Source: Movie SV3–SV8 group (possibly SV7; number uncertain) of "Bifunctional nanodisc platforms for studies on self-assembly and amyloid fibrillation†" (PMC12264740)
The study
The authors mix human amylin (hIAPP), a peptide that can form amyloid, with lipid nanodiscs (4:1 DMPC:DMPG, about 10 nm across) held by either a polymer belt (PMA) or a peptide belt (4F), and test how each type affects hIAPP assembly. The system is cell-free.

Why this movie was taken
The SV3–SV8 set films nanodiscs deposited on mica after fresh hIAPP monomer is added (1 or 5 µM in the text for PMA-nanodiscs; 200 nM to 5 µM overall). Which belt and dose this file shows is unsure. Simple file order would instead suggest SV9 (preformed hIAPP fibrils plus monomer, no nanodiscs), but the frames supplied fit a nanodisc sample better. Single panel, label-free high-speed atomic force microscopy: colour shows surface height, normally brighter for higher. The printed clock runs from 0.00 s to 897.00 s. Scale bar 50 nm; the field is about 150 nm wide.

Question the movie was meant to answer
Does the surface, including the particles and the space between them, change over time with hIAPP present, and if so how?

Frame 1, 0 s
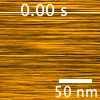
Human amylin (hIAPP) is a 37-residue, positively charged peptide hormone that is largely disordered as a monomer. In other work, anionic membranes attract it, favour a partly helical bound state and, by concentrating it, can help it convert to β-sheet oligomers and fibrils, sometimes damaging the bilayer. Here the membrane is cut down to discs about 10 nm wide, where DMPG supplies the negative charge among DMPC and a PMA or 4F belt shields the hydrophobic rim. So small a patch may hold only a few peptides, and the belt itself may bind hIAPP, so a disc could trap early assemblies or seed growth. The experiment probes whether discs resting on mica, probably the sample here, gain material, fuse, break up or give rise to fibrils once fresh monomer is present; bare mica can also adsorb the peptide.

The starting state of the discs and peptide cannot be read yet. Neither 10 nm particles nor fibrils can be made out, only streaks along the scan lines that differ from one line to the next, which suggests that the tip is not yet tracking the surface. This frame therefore neither shows an empty surface nor offers a baseline for hIAPP assembly.

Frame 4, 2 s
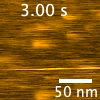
Discrete particles can now be made out on the surface by 3.00 s, most plausibly nanodiscs already adsorbed to the mica. About half a dozen raised patches stand apart on a lower background, roughly 7–12 nm across the scan lines, which fits single discs. They stretch to about 15–25 nm along the scan, probably because the tip follows their far sides poorly, so disc pairs or attached peptide cannot be inferred from that length.

The particles' sudden appearance reflects the tip beginning to track, not hIAPP assembling within seconds. Bound hIAPP is not ruled out, since a few peptides would add little height to a disc, and small hIAPP oligomers on mica could look similar. The thin bright line crossing the whole field runs almost exactly along the scan and is probably another tracking streak; a fibril should reappear in the same place. This gives a first, rough baseline for the discs and the gaps between them.

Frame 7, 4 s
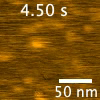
Several particles, probably discs, stay adsorbed to the mica: the tallest one, its neighbour at the field edge and a few others reappear within a few nanometres of where they sat 1.5 s ago. Loosely held discs would be expected to wander or detach under the scanning tip, so these are held fairly firmly. Since mica and DMPG are both negative, cations or positively charged hIAPP may bridge them, but the frames cannot show that.

The line across the field is gone without trace, which supports a tracking streak rather than a fibril. Small particles, about 10–14 nm wide, now stand out in the lower part of the field, while one near the top is no longer distinct. Discs or hIAPP oligomers could have landed or left, but better tracking explains this equally well. No growth, fusion or fibril is evident yet.

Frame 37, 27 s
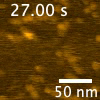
The discs, probably, are still a scattered layer on the mica, with no fibril and no sign of growth. The tallest particle and the one on its right flank shift together by about 15–20 nm while keeping roughly their spacing, so the sample probably drifted under the tip and these two stayed attached. As the streaks fade, mostly between 19.5 and 24 s, the tallest particle shrinks to about 15 nm along the scan. This supports the earlier reading that its length came from poor tracking rather than attached peptide.

By 27 s more than a dozen particles, many 8–14 nm wide, stand out from flatter gaps. Because all the contrast sharpened at once, many may have been there already, though discs or hIAPP oligomers could also have landed. Some sit in loose clusters but remain separate bumps, so fusion is not shown. The small particles in the lower field do not persist as reliably, and some are probably held loosely enough to move or be displaced by the tip.

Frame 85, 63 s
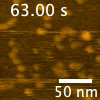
The nanodiscs, probably, remain attached as separate particles, and most of the apparent change comes from new surface entering view. Particle groups move together by 20–27 nm in one scan, rest at 36–39 s, and share no recognisable layout across 40.5–43.5 s, as repositioning of the scanned area would produce. The 63 s population is therefore not the 27 s one, and its tall particle came in from the edge rather than growing.

Elongated bodies pass through the field. A lumpy one about 40 nm long keeps its form from 34.5 to 39 s, and at 42 s an arched, bumpy one spans roughly 95 nm. Rows of touching discs could look like this, but a short hIAPP fibril already on the surface cannot be excluded; both leave view before any growth could be judged.

Once motion slows after 51 s, a curved string of roughly 10 nm beads keeps its layout, and a rod about 25 nm long persists from 45 s without lengthening. The tall particle becomes less prominent between 48 and 63 s; it may have lost material, or tip contact changed.

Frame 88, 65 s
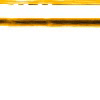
The nanodiscs, probably, were still attached and separate at the last readable moment, 64.5 s, after which the surface is lost. The curved string of beads, the arc of neighbouring particles and the rod kept their places, with no fibril. The tall particle is again about 17 nm along the scan, so the narrowing I took as possible loss of material was probably changing tip contact.

The next scan goes off scale in bands running the full width of the field. hIAPP binding or assembling would raise local spots, and even a uniform peptide layer should not rise and fall abruptly along whole scan lines. The tip or its height reference was therefore probably disturbed. Adding hIAPP to the liquid could do this, as could a bubble or loss of tip contact; the frames cannot tell. If it was the addition, the preceding layer would be a peptide-free baseline, and its rods and clusters would more likely be neighbouring discs than hIAPP oligomers.

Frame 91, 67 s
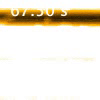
The discs and any hIAPP on them remain unreadable at 67.5 s, so binding, detachment or assembly can be neither claimed nor excluded. The surface is still off scale apart from a low band across the full width, and the faint marks elsewhere are too weak and too stretched along the scan lines to be discs or fibrils. The band keeps nearly the same place as before, but it spans whole scan lines and holds no particle that can be matched to the earlier beads or rod, so it probably reflects the height reference rather than a gap in a peptide layer.

The disturbance has now outlasted a single scan, which fits a change in the liquid or tip contact better than one brief knock. If hIAPP was being added, its first contact with DMPG-containing discs could fall in this gap, since electrostatic binding can take only seconds in other systems. The useful test is whether the earlier particles return unchanged.

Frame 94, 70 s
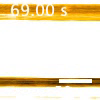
The discs and any hIAPP they have bound still cannot be read at 69.0 s, so this interval adds no evidence for binding, detachment or fibril formation. Within 1.5 s the low band near the top of the field has become higher and more even, and a second one has appeared in the lower part, again across whole scan lines. A peptide layer opening or filling in would be expected to leave irregular patches around the discs, so this strengthens the height-reference reading. The fine marks inside the bands run along the scan and match none of the earlier beads or the rod, so even the lines back within range do not show the discs.

The disturbance now spans three scans. That still fits liquid being added or the tip losing contact, without separating them, and any hIAPP arriving now would be meeting the discs unseen.

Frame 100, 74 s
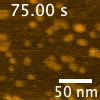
The discs, probably, come through the disturbance as separate particles, and hIAPP has not visibly buried, fused or dissolved them. The surface stays off scale until 72.0 s and is readable at 73.5 s, with flat low gaps. Most particles reappear together, about 10 nm away in each direction. The curved string of beads, the elongated body about 25 nm long and the prominent 17 nm particle are therefore the same objects as before, and their attachment outlasted the gap.

That quick recovery argues against a thick peptide deposit and supports a shifted height reference; a thin, even layer of adsorbed hIAPP could still be hidden, because heights are relative. A lobed patch beside the string looks fuller than before, as a newly landed disc or oligomer would make it, but it lies near the field edge. No new fibril is visible. If peptide was added, a few bound molecules per disc would probably go unnoticed here, so this frame serves as a starting point for later growth.

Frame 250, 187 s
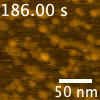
Small particles settle into the gaps between anchored discs, so the surface is slowly gaining material. A diagonal trio of discs keeps its spacing from 75 to 186 s while the sample drifts about 60 nm. Fresh surface adds some crowding, but low ground also fills on the same patch. Raised material covers about half the field by 130–186 s, against little more than a third at 75 s; it had held near two fifths between 36 and 64 s, before the disturbance. The rise therefore follows the disturbance, which suggests that hIAPP, or oligomers of it, arrived then and began adsorbing, though stray discs could also land.

The end disc of the string beside the trio changes abruptly. After keeping a steady height to about 159 s, it becomes nearly twice as prominent within three scans and stays so, without widening beyond roughly 10 nm. Drift cannot do this; a second disc or a hIAPP oligomer landing on top could.

A lumpy band roughly 70 nm long mostly drifted in. Its uneven width suggests touching discs, perhaps bridged by hIAPP, rather than a fibril.

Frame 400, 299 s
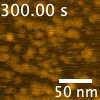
The nanodiscs, probably, remain anchored while the gaps between them keep filling and one particle makes a well-defined visit. The tall particle that gained height earlier and the cluster beside it keep their layout from 186 to 300 s, despite about 60 nm of drift, and the tall one keeps both its added height and its roughly 10 nm width. Whatever it gained is held firmly.

About 55 nm from it, a compact particle appears between two scans at 240 s, stays at one spot for about 40 s and is gone by 282 s. A loosely held disc or hIAPP oligomer that landed and then detached or was swept off by the tip would behave this way.

Smaller, fainter particles accumulate more gradually: raised material now covers about three fifths of the field, against half at 186 s. Continued adsorption of hIAPP or small oligomers fits, although drifted-in surface contributes until about 270 s. The lumpy band stays in place without clear lengthening, which supports touching discs. No fibril is evident.

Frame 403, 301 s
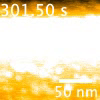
The nanodiscs, probably, stay attached through a second disturbance, and this time part of the layer remains readable while the height shifts. Within one scan the field goes off scale across nearly its full width. In the lower part, however, the lumpy band, the small particles beside it and the prominent one farther down keep their places to within a few nanometres. The gaps appear raised along with the particles, and a thick hIAPP deposit would be expected to bury or blur them. This strengthens the height-reference reading.

The likely cause is again a disturbance in the liquid or tip contact. A second hIAPP addition, about 235 s after the first episode, is a reasonable guess but is not shown. One bump beside the band lies where a gap was, so a disc or oligomer may have landed, but clipping makes a single frame unreliable. No fibril is evident, and the off-scale upper part cannot be judged.

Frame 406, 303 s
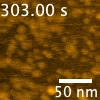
The nanodiscs, probably, come through the second disturbance unchanged, with no sign that hIAPP buried or dissolved them. The whole field is readable again one scan later, much sooner than the first time. The particles seen just before reappear in the same layout, displaced together by about 27 nm sideways and 9 nm along the other direction, so the disturbance shifted the scanned area rather than rearranging the discs. The tall particle has gone out of view only because of this shift.

Low gaps return along with the discs, which argues against a sudden thick deposit, and their extent has not changed abruptly. A string of beads about 12 nm across and a lumpy rod about 25 nm long fit neighbouring discs, perhaps bridged by hIAPP, better than a fibril. Broad patches with little relief could be touching discs or adsorbed peptide between them. If more peptide was added, its effect must show as a change in the pace of gap filling, not in this scan.

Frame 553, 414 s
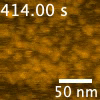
The nanodiscs, probably, keep their anchored arrangement while material goes on filling the spaces between them. By 318 s the field has moved back sideways by about 33 nm, returning the surface seen before the disturbance, so discs can be compared in place. The tall particle returns with its roughly 10 nm width, and it and a broad particle about 120 nm away hold their spacing to within a few nanometres through 414 s. These discs have neither detached nor visibly grown.

Against that fixed pattern, the low ground becomes shallower and more dotted, including the channel between the lumpy band and the broad patch beyond it. Raised material reaches about seven tenths of the field by 410 s, from under two thirds at 306 s. Because this is the same surface throughout, drift cannot supply it. Small hIAPP oligomers or peptide adsorbing on free mica is the likeliest cause; stray discs are possible. Height jumps such as the one at 402 s raise discs and gaps together and are separate from this trend. No fibril is evident.

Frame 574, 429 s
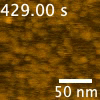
The nanodiscs, probably, stay anchored, and the gaps remain fuller than at 300 s once a brief height jump has passed. At 417 s the height rises partway through one scan, lifting discs and gaps together, and it falls back within a scan or two. That is a height-reference shift, not peptide arriving and leaving. Afterwards low ground again shows beside the lumpy band, so part of the brightness at 414 s was this offset. It does not return to its earlier depth, though: raised material still covers about seven tenths of the field, and the original low ground stays higher than it was at 300 s. The adsorbed material, probably hIAPP or small oligomers, has therefore mostly stayed.

The particle emerging from beneath the clock is the tall one seen before, carried by the same drift of roughly 8 nm as its neighbours, so it is not a new landing. The broad patch still shows bumps of disc size, which fits touching discs with material between them. No fibril is evident.

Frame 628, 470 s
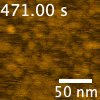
The nanodiscs, probably, hold their arrangement, and the material that filled the gaps stays in place. The tall particle, about 10 nm wide, and the broad one across the field move together by about 15 nm while keeping their spacing, with most of the displacement over by 444 s. Height jumps at 435 and 439.5 s lift particles and gaps together and then vanish, so they report the height reference rather than binding.

Between these jumps, raised material covers roughly three quarters of the field, slightly more than at 429 s and twice the extent seen just after the first disturbance. The gaps vary from scan to scan, but they do not reopen to their earlier depth, as expected if hIAPP or small oligomers adsorbed and stayed on the mica. Filling is now slow, perhaps because little open mica remains.

A small bump beside the tall particle and a lobed, roughly 20 nm cluster beyond persist from 450 s, supporting anchored discs; hIAPP links between them remain unseen. The broad particle's stretched outline at 471 s lies along the scan, so it is probably poor tracking rather than fibril growth.

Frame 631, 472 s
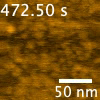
The nanodiscs, probably, did not visibly change over this single scan, and nothing shows hIAPP adding to them or leaving. The bright disc-sized particle, the small bump diagonally below it and the lobed cluster beyond all reappear within a few nanometres of their earlier places, as attached particles should. The tall particle across the field is shorter along the scan and less prominent again, which supports poor tracking as the cause of its stretched outline at 471 s, rather than fibril growth.

The ground between the discs looks lower through the middle of the field and higher just above it. Because these shifts run along the scan lines across much of the field, the height reference probably moved, so they are not evidence of peptide desorbing from one strip of mica and adsorbing on the next. A small dip within one cluster could be a space between neighbouring discs, but one scan cannot establish membrane damage by hIAPP.

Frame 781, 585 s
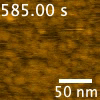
The layer between the nanodiscs, probably, is levelling out as the remaining gaps become shallow and broken. Overall relief falls by about a fifth between 490 and 585 s, while a weakened version of the original disc pattern can still be matched to the same surface. The tall particle tests the obvious alternative, a blunted tip: apart from spells of stretching along the scan, it stays about 10 nm wide and stands almost as high above its surroundings as at 471 s. Tip wear that hid gaps this well should have broadened it. Adsorbed hIAPP or small oligomers rising toward the height of the lower discs is therefore likelier, with disc lipid spreading or noisier tracking as possible contributors.

The tall particle ends about 18 nm from its earlier place, after a sideways excursion. The small bump diagonally below it keeps its position relative to it, about 30 nm across and 23 nm down, and is faint at 585 s only because the ground around it has come up. The thin line across the field is confined to about one scan line, making a tracking streak likelier than a fibril.

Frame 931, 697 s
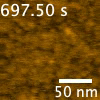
The surface has become a nearly continuous, low-relief layer in which a few taller particles stay anchored. Raised material covers about four fifths of the field, and the gaps that remain are small and scattered. This fits hIAPP or small oligomers having filled most of the free mica, with the pace now slow because little space is left.

The tall particle shifts about 26 nm between 585 and 603 s and drifts partly back by 660 s, and the small bump diagonally below it keeps the same offset, so both are still attached. A second tall particle, about 65 nm away near the top, holds its place beside it from about 600 s to at least 645 s, which makes it another anchored body rather than a brief visitor. At 697.5 s drift puts the first tall particle beneath the clock, so its absence does not show detachment.

Around 696 s a new raised body stands out where nothing comparable showed at 678 s. It looks like a diagonal ridge about 25 nm long and crosses the scan lines, so it is no streak. A disc or oligomer that landed beside another could make it; one frame cannot establish a fibril.

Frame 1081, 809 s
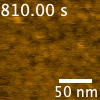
The layer goes on flattening, and hIAPP still builds no fibril. Relief falls by a further seventh between 697 and 810 s, and the tall particle stands about a quarter less high above its surroundings than at 585 s while staying about 10–12 nm wide. A filling layer that rises around the discs would lower them in this way without broadening them; lost contrast in tracking may add to it.

The tall particle lost beneath the clock reappears by 720 s with its small bump at the same offset, about 29 nm across and 21 nm down, and both hold that arrangement to 810 s through excursions of up to 15 nm, so neither detached. A second neighbour, about 26 nm below the tall one, is distinct at 735–753 s but only a faint rise at 810 s; it may have lost loosely held material or been levelled by its surroundings.

The ridge at 697.5 s is a compact particle about 10 nm wide in the following scans, holds its place until 720 s and is gone by 723 s. A growing fibril should persist, so a loose disc or oligomer that visited for about 25 s is likelier.

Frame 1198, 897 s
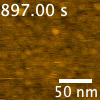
A mobile particle, probably a nanodisc or a compact hIAPP oligomer, hops across a surface whose gaps have almost disappeared. It appears between two scans at 829.5 s, shifts back and forth by 10–20 nm around 838–845 s, then stays at one spot for about 30 s. At 879 s it jumps roughly 20 nm within a single scan and settles, after a little wandering, about 18 nm from its resting place. The surrounding surface moves only 1–2 nm between 868.5 and 897 s, so drift cannot explain this. It stays about 10 nm wide, as a weakly held body hopping between sites or pushed by the tip would.

The layer beneath is flatter than at any earlier time, with about half the relief seen after the first disturbance, and only traces of the original disc pattern remain. The compact hopper shows that the tip still resolves a 10 nm body. hIAPP or small oligomers filling the space between discs, perhaps with spread disc lipid, therefore remains the likelier explanation. Fine streaks lie along the scan, and no fibril is evident: the surface has gained material, apparently as a film rather than as fibrils.

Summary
Human amylin (hIAPP) is positively charged, so DMPG-containing nanodiscs and negatively charged mica should both attract it. Here the particles, probably nanodiscs on mica, are clear by 27 s as separate bumps about 10 nm wide plus strings and clusters. The height went off scale from 66 to 72 s, perhaps because peptide was added, and the same discs returned at 73.5 s. From then on the ground between them filled. Raised material covered little more than a third of the field at 75 s, three fifths by 300 s and three quarters by about 450–470 s; relief then halved from its early value by 897 s. A second disturbance at 301.5 s shifted the view by about 27 nm but left the discs in place. From about 270 s nearly the same surface stayed in view, so drift cannot account for the filling after that. One disc nearly doubled in prominence at 160–163.5 s and was followed, firmly attached and about 10 nm wide, for more than ten minutes. A few particles were mobile: visits lasted 40 s (240–280.5 s) and 25 s (about 696–720 s), and one hopped about 18 nm late on. No fibril grew in 15 minutes.

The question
Yes, the surface changes, chiefly in the space between particles. Open gaps are replaced by a nearly continuous, low-relief layer, while the tallest discs hold their places. The filling begins after the first disturbance; coverage was steady from 36 to 64 s. Another recording of the same study shows a similar off-scale episode followed by the same filling within about a minute, whereas a third keeps its gaps open for 30 minutes despite a similar episode, so scanning alone does not cause it. Tip blunting is unlikely, because 10 nm bodies stay compact to the end. Adsorbing hIAPP or small oligomers is the best explanation, but the images cannot name the material, and the addition time, dose and belt type are not known here.

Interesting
1. The added material forms a film, not fibrils. Mica and disc surfaces may capture hIAPP as small, non-fibrillar assemblies; in other work, nanodiscs stabilised a membrane-bound hIAPP intermediate (PMC5706959). I am confident of the filling, less so of its identity. Adding hIAPP to bare mica, adding buffer to discs, and varying the dose would separate peptide on mica from peptide on discs.

2. The original disc pattern fades late on. The film may rise to disc height, or hIAPP may loosen discs so that lipid spreads. My confidence in either is low. Labelled lipid, or absolute heights measured against a scratched patch of mica, would tell them apart.

3. A disc abruptly gained height and kept it, while others came and went. A second disc or an oligomer may have stacked on it. The event is clear; the cause is not. Height histograms with and without peptide would help. Elongated bodies, one about 95 nm long, passed through view at 34–42 s, before the first disturbance; these could be rows of discs or short fibrils already present, and they left before growth could be tested.

